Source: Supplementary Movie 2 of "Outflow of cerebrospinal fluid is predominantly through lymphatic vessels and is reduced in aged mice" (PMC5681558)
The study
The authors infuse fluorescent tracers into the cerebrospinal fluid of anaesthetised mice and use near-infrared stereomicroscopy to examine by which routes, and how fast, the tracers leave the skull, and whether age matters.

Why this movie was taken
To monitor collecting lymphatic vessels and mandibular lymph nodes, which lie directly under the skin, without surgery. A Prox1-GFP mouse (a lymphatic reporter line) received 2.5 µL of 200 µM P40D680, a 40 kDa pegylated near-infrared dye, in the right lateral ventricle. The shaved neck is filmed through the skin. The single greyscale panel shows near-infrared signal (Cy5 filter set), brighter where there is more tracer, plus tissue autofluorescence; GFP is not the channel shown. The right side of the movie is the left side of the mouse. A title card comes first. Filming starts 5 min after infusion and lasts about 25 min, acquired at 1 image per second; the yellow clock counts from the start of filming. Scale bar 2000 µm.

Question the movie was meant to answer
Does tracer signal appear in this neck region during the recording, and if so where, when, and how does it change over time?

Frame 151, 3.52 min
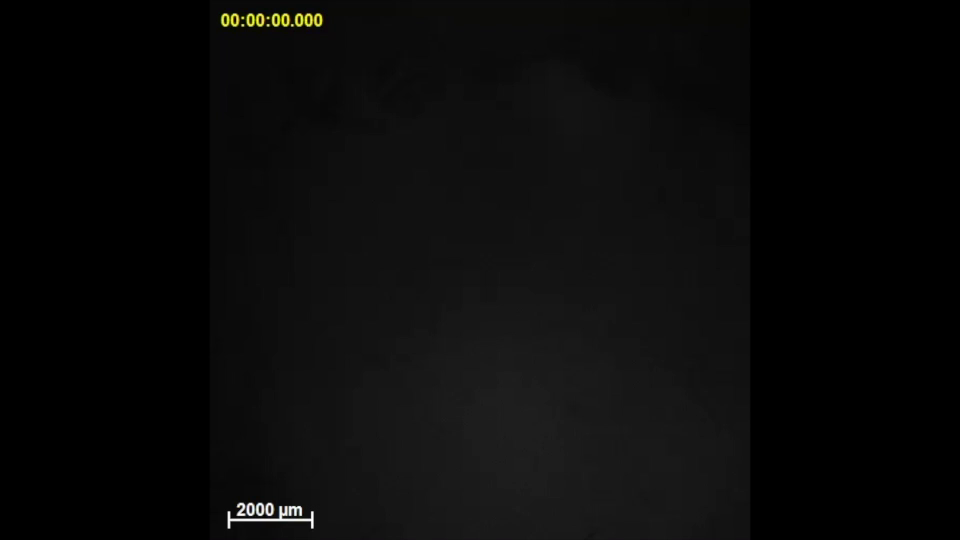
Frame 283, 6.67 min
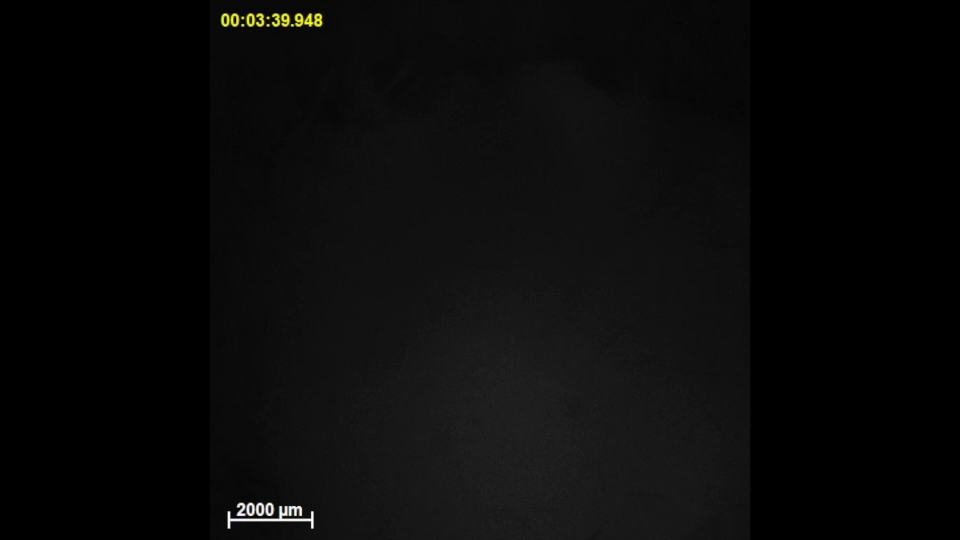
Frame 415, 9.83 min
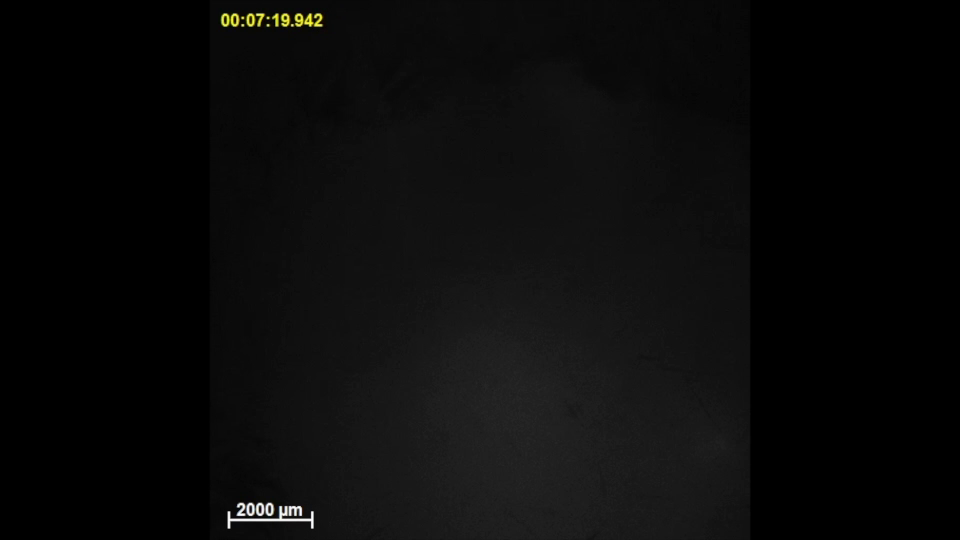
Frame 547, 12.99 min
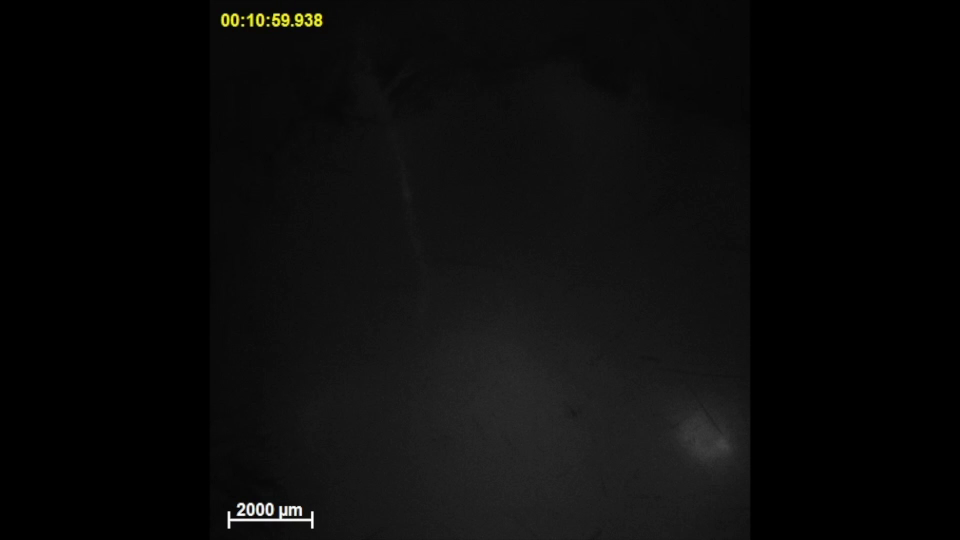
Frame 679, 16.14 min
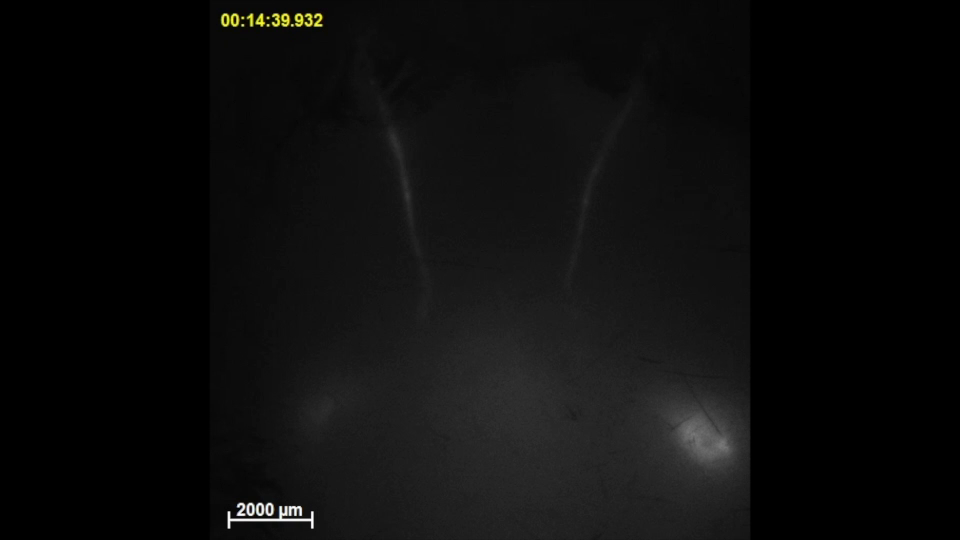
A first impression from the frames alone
Node and collector fill in opposite orders on the two sides; the left node, opposite the infused ventricle, loads first. Frames: a patch at the left node is detectable at about 6 min on the clock and is a clear body by 9 to 10 min. The left collector is only plain at about 11.6 to 12.2 min. On the right, the collector is easy to see by 8 to 9 min and its node is clear only later. Established: a node receives several afferent collectors. Inference: the left node was probably first supplied by an unseen afferent, so tracer may reach one node from separate outlets with different delays. Alternatives are lymph too dilute to show in a thin vessel, a deeper right node, or a chance asymmetry in this one animal.

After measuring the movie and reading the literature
One neck node fills before its visible vessel
In one mouse, dye leaving the brain's fluid lights up the left neck lymph node about five minutes before the lymph vessel seen under the skin on that side, while on the right the vessel lights up first; the authors had already noted the early left node and put it down to a hidden, deeper lymph route.

Dye infused into the brain's fluid reaches lymph nodes under the jaw through lymph vessels. If the vessel visible beneath the skin were a node's only supply, it should brighten first. In this one mouse it does on the right and does not on the left: one of two sides.

The tests that would show why, tying off the visible vessel or exposing the left node's other vessels, cannot be run on a movie. Nor can repetition be tested: the one other movie opened shows a vein region without these nodes.

After correcting a skin drift of about four pixels, the left node rises above baseline at 4.4 min on the movie clock, the right vessel at 6.3, the right node at 8.8 and the left vessel at 9.5. Two other criteria give the same order, as do 12 of 12 choices of node region on each side. None of 12 control positions crossed threshold. The left-side result is robust. The right-side margin shrinks to 0.6 min in the strictest case, and a deeper right node could look late.

Could the left vessel have carried dye too dilute to see? Partly open. Artificial vessel signals of 0.2-0.4 grey levels were found in 34 of 40 trials, but fainter ones almost never. Even with the left vessel set at 0.4, the left node gains at least 14 times its vessel's brightness per minute at 8-10 min, against less than one once both carry dye. The node also lights first at its caudal-lateral pole, away from the side where the vessel descends. An unseen second vessel is the best explanation. It is inferred, since none is visible in this mouse.

None of this is new. The legend of this very movie says the left node appears before its superficial vessel, 'indicating a connection from the deep cervical region'. The Results say such early filling was often seen in caudal mandibular nodes, and Supplementary Fig. 2d shows such a connection. A facial-nerve route is also shown, and a later study places superficial nodes outside the deep cervical stream, so the exact route is unsettled.

The suggestion that the side opposite the infusion matters is not supported: the Methods report no consistent difference between sides.

What remains is a set of onset times and a left-right contrast in one mouse. The finding is real, its main interpretation agrees with the authors', and it is already in the source paper.

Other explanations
1. Left collector feeds the node with lymph too dilute to see (about 9%). For: a node accumulates dye, the video is 8-bit and compressed, and signals of 0.1 were found in only 1 of 20 trials. Against: it needs at least about 15-fold more node gain per unit of vessel contrast than later, and the right collector is detected at 0.26. 2. An unseen superficial afferent from the lateral frame edge, or a deeper branch of the same facial collector (about 15%, counted within 'unseen afferent'). For: the first spot is close to the frame border. Against: no track in high-pass maps, though a deep or dim one would be missed. 3. Drift, display, noise or central glow (about 2% for the left side). Against: 0 of 12 nulls crossed threshold and 12 of 12 ROI choices keep the order. The early midline glow lowers right-node contrast before 8 min, to -0.2 at 7 min, so the right-node onset is the least certain. 4. A consistent effect of the infused side (about 4%). Against: Methods report no consistent difference between injected and contralateral nodes. 5. Right node looks late because it lies deeper (about 20%, untested). This would undo the 'opposite order' but not the left-side result. Against: a streak from the collector's end towards the node at 9-11 min fits supply by that collector.

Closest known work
PMC5681558 (the source; opened): same movie, same node, same order, same explanation. What is left: onset times for each structure and the explicit left-right contrast, in one mouse. PMC10808075 (opened by keyword): CSF tracer in Prox1-GFP mice; superficial cervical nodes fill but 'were not downstream to the NPLP and deep cervical lymphatics'. It differs by cisternal infusion and stills at 30 min, and speaks against a deep cervical supply as the general rule, leaving the facial-nerve route open. PMC12984476 (opened by keyword): unequal right and left drainage among mandibular, parotid and deep cervical nodes, in swollen nodes injected directly, not CSF. PMC3879644 and PMC7471332 (openings only): CSF tracer followed to neck nodes in live mice; fill order not checked.

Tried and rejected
AGAINST MY READING: injected vessel signals of 0.1 or less are almost always missed (1 of 40 trials at 0.05-0.1), so the flat left collector is an upper bound and the earlier ratio near 80 is withdrawn for 'at least about 14'. The injection was done after the codec, so the true limit may be worse. One off-node null drifted to 0.32. Right-node contrast dips before 8 min. No second afferent track seen in high-pass maps. PMC10808075 does not place superficial nodes downstream of deep cervical vessels. OTHER CHECKS: unregistered traces give the same order. A left-node surge at 11-12.5 min followed by a plateau at the bright spot coincides with faster skin drift and is weak in the whole node, so not interpreted. Midline glow rising from about 4 min: diffuse, source unknown, not pursued. Curved bands in difference images look like compression contours.

